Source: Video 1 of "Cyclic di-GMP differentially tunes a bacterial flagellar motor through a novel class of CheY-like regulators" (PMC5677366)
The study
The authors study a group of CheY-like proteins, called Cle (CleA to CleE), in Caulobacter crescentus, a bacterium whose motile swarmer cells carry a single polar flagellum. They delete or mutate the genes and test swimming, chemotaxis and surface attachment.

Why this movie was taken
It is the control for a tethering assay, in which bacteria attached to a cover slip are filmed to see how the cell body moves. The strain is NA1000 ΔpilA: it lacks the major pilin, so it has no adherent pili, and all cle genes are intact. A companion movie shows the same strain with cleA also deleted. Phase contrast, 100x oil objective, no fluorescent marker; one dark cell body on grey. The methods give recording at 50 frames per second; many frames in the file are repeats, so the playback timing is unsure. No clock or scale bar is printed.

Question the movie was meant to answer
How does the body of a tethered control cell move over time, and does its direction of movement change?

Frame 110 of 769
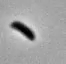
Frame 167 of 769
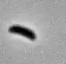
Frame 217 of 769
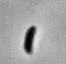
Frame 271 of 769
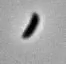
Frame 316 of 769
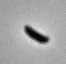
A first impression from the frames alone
Each motor reversal puts the body in a second, reversible posture: the bend flattens and the pivot crosses the long axis. Seen: in the clockwise spells the rod looks much straighter (frame 280 is almost straight, frame 127 nearly so) and the pivot lies on the other side of the long axis. Both recover when counterclockwise turning resumes. By eye the flattened body is not clearly shorter end to end. Inference: a curved rod that rolls about its own long axis loses projected bend without losing length, whereas tilting should shorten it, so roll is the better guess. The crescent shape would then act as a built-in roll gauge: reversed torque both swings the body and rolls it to a new resting angle through a flexible hook or tether. The background does not describe such a torque-dependent posture switch, and it could alter drag and contact with the surface each time the motor switches.

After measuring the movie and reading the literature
Tethered bacterium changes pose when turning reverses
In both tethered Caulobacter cells filmed (2 of 2), the banana-shaped body takes a second, flatter-looking pose, with the pivot on the other side of its midline, whenever its turning reverses, and it goes back when turning reverts; a roll of the body is the likeliest reason, but depth was never measured.

Limits first. Two cells were filmed, one per movie, with no depth, no straight (creS) mutant and no non-switching cell. Roll is therefore an inference, and its cause is untested. One measurement in the second cell goes against the simplest version.

A Caulobacter swarmer is a curved rod with one polar flagellum. Tethered to glass, the whole body turns. The first reader proposed that each reversal also changes its pose. In the control cell it does. The pivot-to-centroid offset across the long axis is negative in 307 of 307 counterclockwise images and positive in 36 of 36 clockwise images, with no overlap. The bend falls from 2.05 to 1.19 px in 5 of 5 clockwise spells and recovers each time. In 7 of 10 switches no image falls between the two offset ranges; in 3 of 10 one does. The body becomes flatter, not straight.

Time-shifting the labels never reproduces this, and it holds in 8 of 8 screen orientations. Slow clockwise images are flat and fast counterclockwise ones bent, so blur and speed are not the cause.

The second movie, one cell lacking cleA, shows the same signs more loosely: offset negative in 31 of 32 counterclockwise spells and positive in 19 of 20 clockwise spells; 89 of 102 clockwise images are flatter than the counterclockwise median. So this one cell shows the effect without CleA; nothing wider follows.

Why would a rod look flatter? In simulation, rolling a crescent hides its bend and keeps its length, while tilting shortens it and keeps the bend. The control cell changes length by only -0.11 +- 0.07 px, so roll fits best there. The second cell, however, is 3.6% longer when clockwise. It must tilt, or conceivably unbend, as well. Within each state, bend and offset hardly vary together, so one roll angle explains the difference between states better than the scatter within them. Small width and area changes also hint at tilt or focus.

My mechanical guess is that reversed motor torque, through a soft hook or filament, finds a new balance against glass and fluid. Wall contact or drag could equally set the angle.

The paper uses these movies only for reversal rate; the seven figures opened plot no tethered cell. The nearest work I opened shows twist-dependent hook stiffness and bead position in E. coli. A pose locked to turning direction in a tethered curved cell was not found in ten open-access searches; subscription papers were not read. That torque moves a soft tether is expected, which limits the interest. More cells, a creS mutant and 3D imaging would decide.

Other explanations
Tilt alone (0.07): does not flatten the bend in simulation and would shorten the control cell; but tilt probably accompanies roll in Video 2, where length changes 3.6%.
Real unbending (0.12): predicts +0.11 px in the control; seen -0.11 +- 0.06 after orientation adjustment. A small tilt could hide this, and the Video 2 cell does lengthen in CW, in the direction unbending predicts, though far more than flattening alone gave in the control simulation. Unlikely for a cell wall within one or two images (established knowledge), not excluded.
Blur or speed alone (under 0.02): slow CW images are flat, fast CCW images bent; in CW, sag rises with speed (rho +0.49).
Passing cells, segmentation, shutter or grid (under 0.02): frames removed; 5 of 5 spells and 8 of 8 orientations agree.
Direction aliasing (0.03): the small steps at switches and in Video 2 argue against it; the two poses remain under either label.
Wall contact or drag on a curved body sets the roll, not the hook or tether (0.4, a rival for cause, not for pose): not separable here.

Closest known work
Nearest opened: PMC9133114 (passages). E. coli hook stiffens with twist; a tethered bead moves closer to the membrane at higher speed, and the authors discuss twist-bend coupling that sets an equilibrium bend; CW/CCW asymmetry in stiffness left unresolved. Same: motor torque sets a resting geometry through a soft tether. Differs: bead on E. coli, graded with speed; no curved body and no pose locked to direction. Left as new: the direction-locked pose of a tethered curved cell body, with the same signs in 2 of 2 cells.
PMC4686982 (passages): torque-driven filament precession and slow tilt on a stuck cell, explained by fluid mechanics. Supports a drag route; no body pose or reversal.
PMC7568532 (passages): Caulobacter rosettes roll on a surface under motor torque and reverse with it. Free, continuous rolling; no resting angle.
PMC9568603 (passages): Caulobacter on a bead, body counter-rotation reverses with the motor. No tethered pose.
PMC6581867 (passages): attached Caulobacter tilt inferred from projected shape, driven by pili; pilA is deleted here.
Recalled, not opened: Lele 2016, Liu 2014, Dominick and Wu 2018.

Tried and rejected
Rejected: blur, speed alone, shutter or orientation effects, passing cells, chance timing, tilt alone.
Went against or weakened my reading: Video 2 length +0.71 px and along-axis offset 5.72 to 6.09 px in CW; Video 2 overlaps, 12 of 102 CW and 9 of 158 CCW images on the wrong side, 1 of 20 and 1 of 32 spells; Video 2 offset is graded through zero speed (rho -0.65 overall); 3 of 10 main-movie posture switches have an intermediate image; width and area fall 2% in CW; within CCW sag falls weakly with speed (rho -0.23) and correlates with measured length (rho +0.37); within each state sag and offset are hardly correlated (+0.13 CCW, -0.08 CW), so a single roll angle driving both is supported between states, not within them.
My first report's '20 of 20 and 10 of 10 spells' counted only spells of 3 or more images; all spells are given now. Its claim that CleA is not needed is narrowed to one delta-cleA cell.

